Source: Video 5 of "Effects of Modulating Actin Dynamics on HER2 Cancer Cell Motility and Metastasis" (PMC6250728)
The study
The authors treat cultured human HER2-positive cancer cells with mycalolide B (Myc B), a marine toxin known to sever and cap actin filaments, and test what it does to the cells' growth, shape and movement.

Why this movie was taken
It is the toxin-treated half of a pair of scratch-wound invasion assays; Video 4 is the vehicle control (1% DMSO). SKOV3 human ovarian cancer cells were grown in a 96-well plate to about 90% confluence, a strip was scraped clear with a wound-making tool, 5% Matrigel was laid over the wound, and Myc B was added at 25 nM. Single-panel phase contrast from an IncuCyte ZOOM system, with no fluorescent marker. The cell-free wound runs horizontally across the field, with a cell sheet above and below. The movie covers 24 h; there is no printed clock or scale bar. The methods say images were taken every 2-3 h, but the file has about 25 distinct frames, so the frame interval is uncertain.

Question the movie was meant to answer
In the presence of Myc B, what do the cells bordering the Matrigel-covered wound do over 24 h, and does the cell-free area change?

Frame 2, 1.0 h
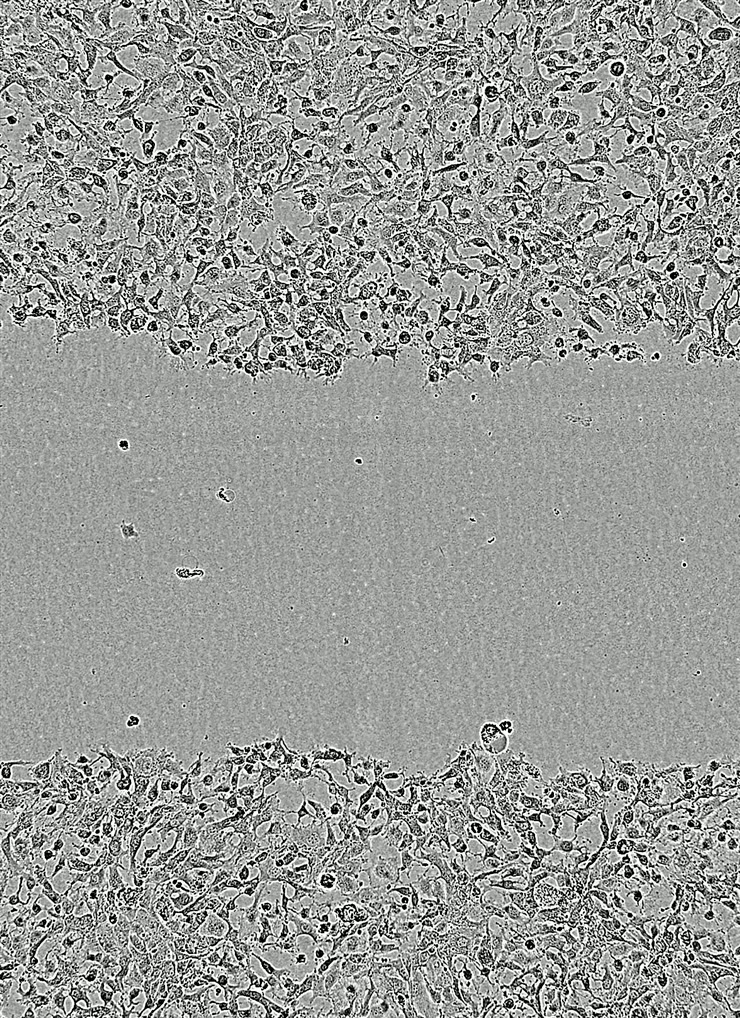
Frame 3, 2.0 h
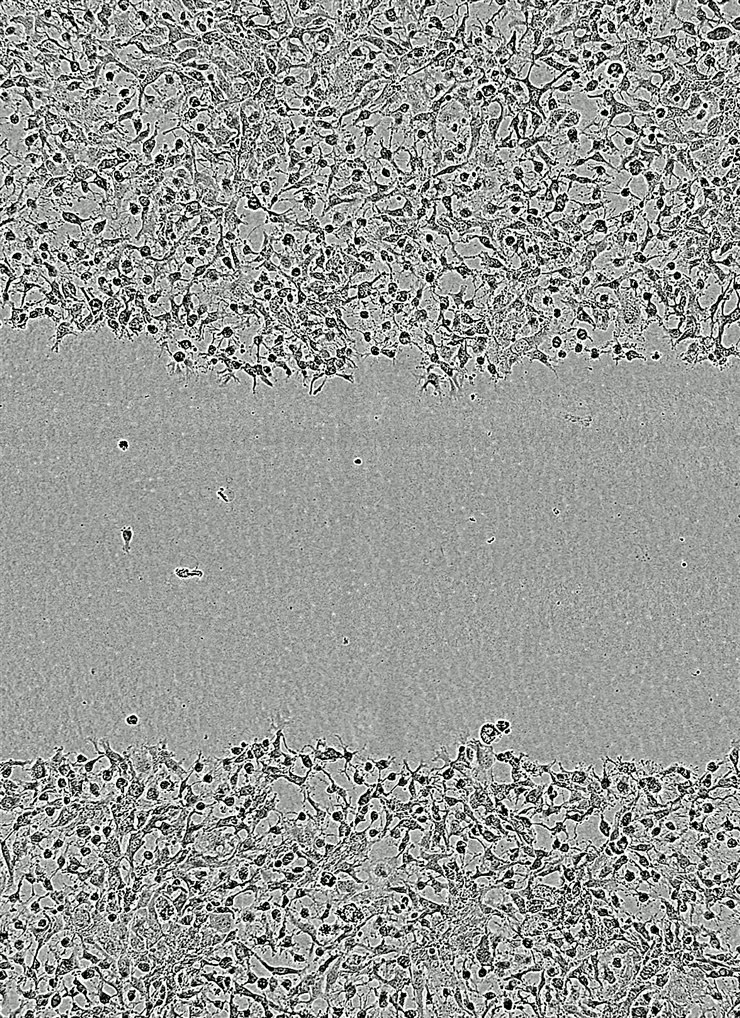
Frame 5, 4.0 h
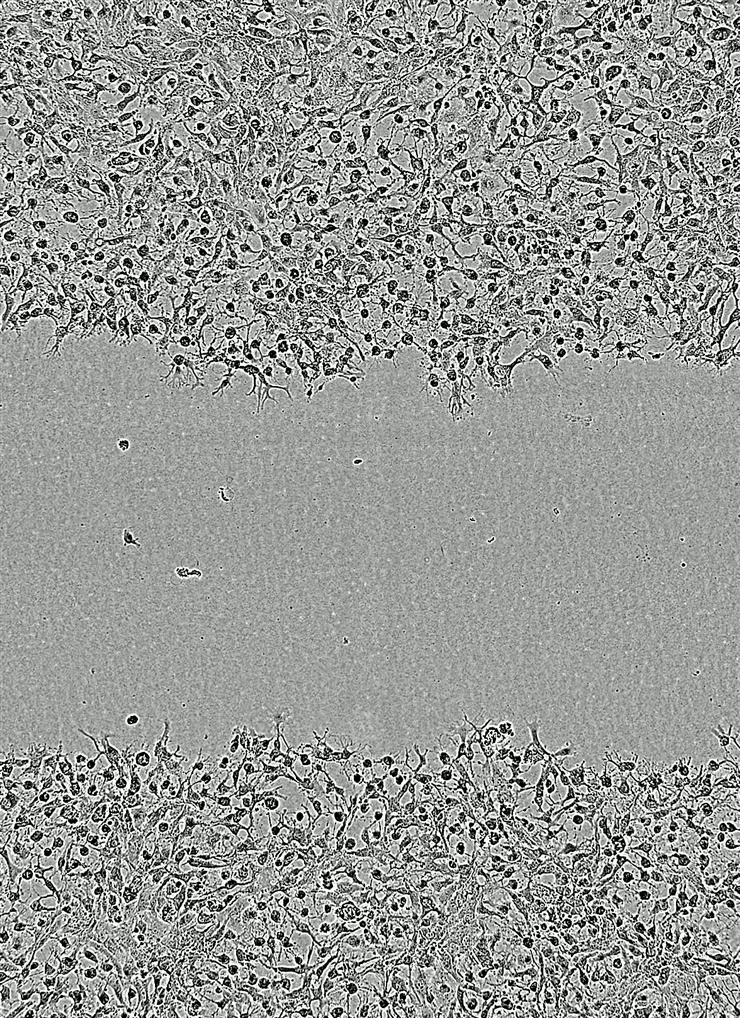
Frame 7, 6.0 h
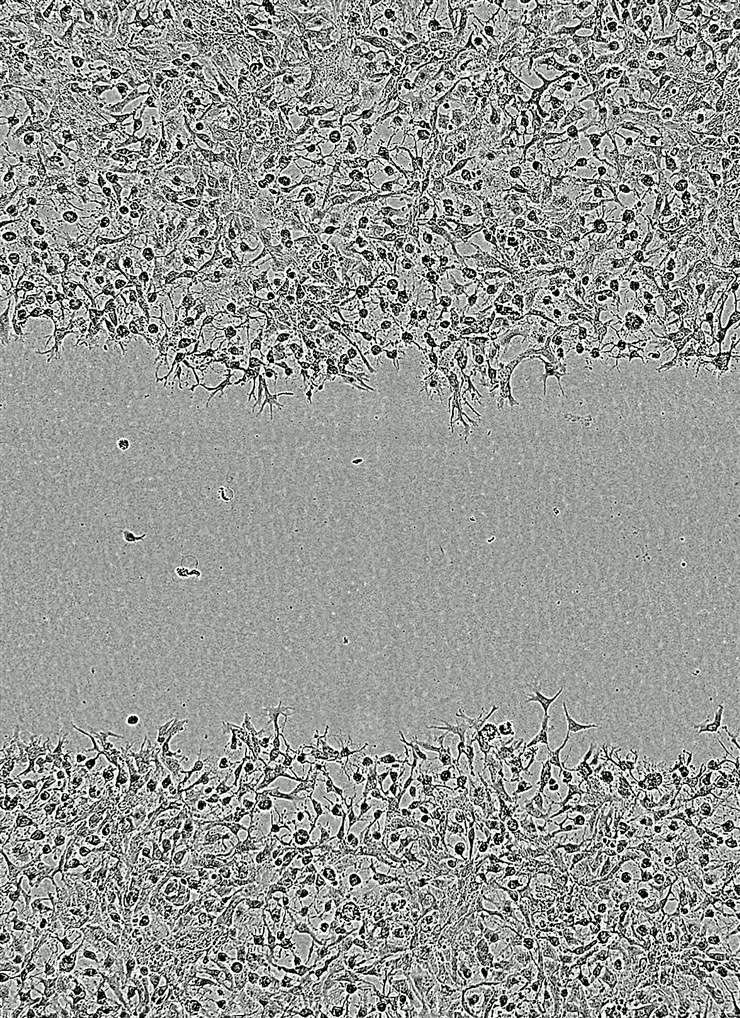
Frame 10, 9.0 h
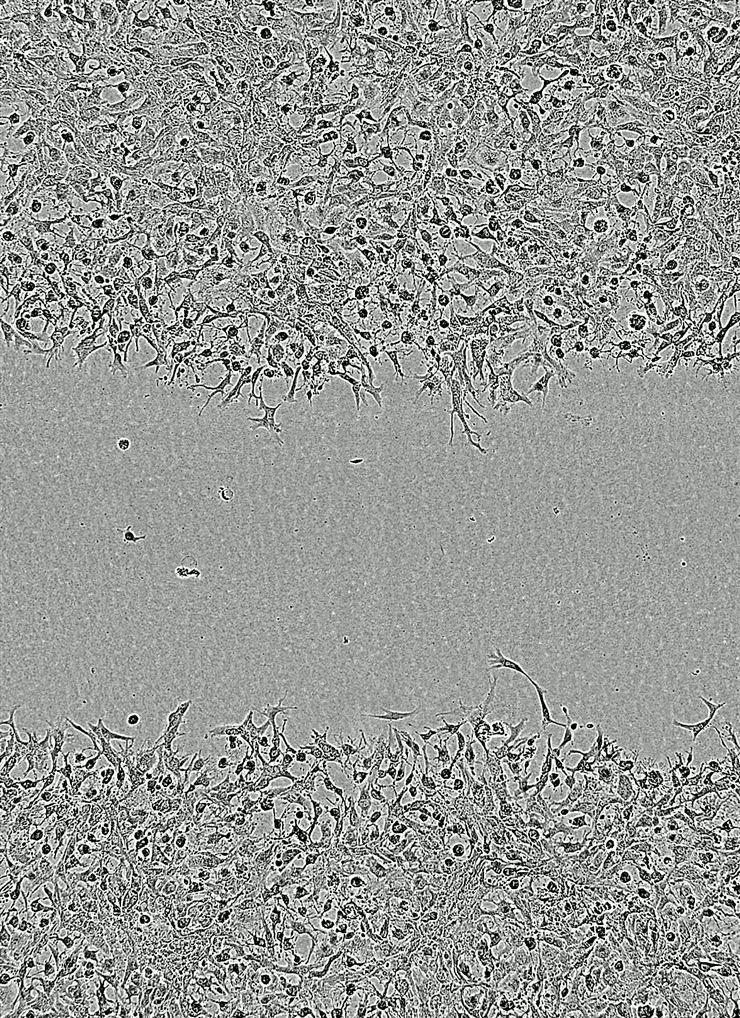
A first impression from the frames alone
Most invasion happens while cells are collapsed or just recovering; the front stalls as they respread. The cell-free area falls by about 9% by 4 h and about 20% by 12 h, when rounded, arborised cells are most common. It falls only a few points more by 24 h, although many cells are flat again by then. If Myc B simply removed motility, the front should be slowest at the collapse and speed up on recovery, and the opposite is seen. Inference: early advance may be thin-arm extension that needs little traction, while the rebuilt actin network may support spreading but not polarised pulling. Part of the early gain is arm area rather than bodies, so the two must be separated.

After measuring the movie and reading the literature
Toxin-treated wounds slow just like untreated ones
In the one toxin-treated well filmed, cells do most of their advance into the wound in the first half of the film, but cells in the one untreated well slow down at least as strongly, so the slowdown alone says nothing about cells collapsing or recovering.

Three tests the original idea needs could not be run: replicate wells, traction force, and mean spread area. What follows concerns one treated and one vehicle well.

SKOV3 cells beside a Matrigel-covered wound round up under 25 nM Myc B and extend branched arms; many later flatten. The first reader noticed that most invasion precedes the flattening and suggested that collapse permits advance while rebuilt actin hinders it.

The timing is real. The cell-free strip shrinks by 7% by frame 5, 18% by frame 13 and 22% by frame 25. Both edges, and 18 of 20 blocks along them, close more in the first half than the second. Rounding near the margin is highest at frames 4-9 and has halved by frame 13, by an index that misses many cells. Thin arms are a minor part, about 17% of closure early and 22% late, and stricter body masks are just as front-loaded.

The meaning does not survive the control. Vehicle cells do not collapse and close over twice as much, yet 20 of 20 blocks also close more in the first half. Half-closure comes at 5.95 and 5.98 frames, and late speed is 19% and 22% of early speed. That is what the reader said would refute the idea. Two measurements show that the curves are not identical: at the strictest threshold vehicle is more front-loaded by 8 h, and on strict body masks Myc B gains a larger share by 4 h, 0.42-0.45 against 0.31-0.32.

Measured against vehicle in the same hours, the treated front runs at 0.55-0.75 in hours 0-2, 0.32-0.35 in hours 4-8 and 0.59-0.64 in hours 8-12, across three thresholds. The shortfall is thus deepest while rounding is high, the reverse of the claim. The weaker early effect is clear on the top edge and slight on the bottom; after 12 h the ratio is uninterpretable. Vehicle speed also follows the treated well's rounding better (0.81) than treated speed does (0.48), so that correlation is shared time.

Why both fronts slow is untested. Slowing closure is documented in some other lines, though not all (PMC7991799), and the source paper's DU145 curves bend with and without Myc B. For SKOV3 invasion the paper plots only the endpoint. Patches behind the treated edge scarcely move, hinting that the first row spreads without the bodies behind following, but the matcher favours still objects. The finding is an ordinary closure curve read without its control.

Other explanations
(1) Collapse-stage arms favour invasion and the rebuilt actin network hinders it (first reader). For: the fast phase overlaps rounding in 1 of 1 Myc B well, and Myc B does gain a larger share by 4 h on strict body masks. Against: same slowing in vehicle; relative speed lowest at 2-8 h. No traction test. About 6%. (2) Arm area inflates the early advance. For: thin arms are about 17-22% of measured closure at threshold 38. Against: body/all closure is 0.83 at 4 h and 0.78 at 24 h, so arms are if anything a larger share late; strict masks stay front-loaded. About 3% as main cause; a minor contribution is certain. (3) The treated front moves by spreading of the first row with little body translation behind (compatible with the best explanation). For: matched patches 25-65 px behind the edge move 0.05-0.32 px/frame from frame 3 on in Myc B, versus 2.1 (0-4 h) falling to 0.1 (18-24 h) in vehicle (an imposed 3 px shift was recovered at 7 of 7 sites). Against: only matches above 0.6 were kept, favouring stationary objects, and numbers differ (mostly 282-329 vs 84-286). About 45%. (4) Segmentation or focus artefact. For: frame 1 has lower texture and the vehicle curve changes with threshold (mask breaks up late at 45). Against: 2 of 2 edges and at least 18 of 20 blocks in each movie at every threshold. About 3%. (5) Rounded cells left at the margin hold the treated front back late. For: 12 vs 5 per 1e5 px2, margin vs deep, frame 25. Against: vehicle slows without them. Not tested directly.

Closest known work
Nearest: PMC7991799 (opened, passages read): frequent sampling shows closure decelerating in A549, HT1080 and HaCaT, with monolayer velocity falling after 12 h in HT1080 and A549 as pioneer cells detach; but 3T3, PC-3 and fibroblasts close nearly linearly, so slowing is common, not universal. Same: untreated scratch fronts slow on this time scale. Left as new: only that one SKOV3 Matrigel well does so with vehicle and one with Myc B. PMC6250728 (source, opened): DU145 curves in Suppl. Fig. 3. PMC4506581 (opened): models PC-3 IncuCyte closure; no collapse question. PMC8298526 (opened): SKOV-3 scratch at 2 and 24 h and 8 h tracking; no deceleration curve in passages read. PMC6525181 (opened): mycalolides; keyword search found nothing on migration or recovery.

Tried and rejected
The first rounded-cell counter failed and was loosened. The rounding-speed correlation in the treated well (0.48) looked supportive but vehicle speed tracks treated rounding better (0.81), so it was rejected as shared time. Gap fraction was tried as a spreading readout and failed. Patch tracking is biased to still objects and its first frame is unusable (22 patches in Myc B). Body-only late ratios are meaningless because vehicle rate is near zero (12-18 h interval -14 to 25). My earlier statement that Myc B starts at its maximum holds on the top edge only; the bottom edge rises from 2.5 to 3.7 px/frame, so it is withdrawn. My earlier statement that arms are the same share at all times is narrowed to 17% early and 22% late. No paper on faster invasion during mycalolide collapse was found (searches 17-19, 23, 24, 29).

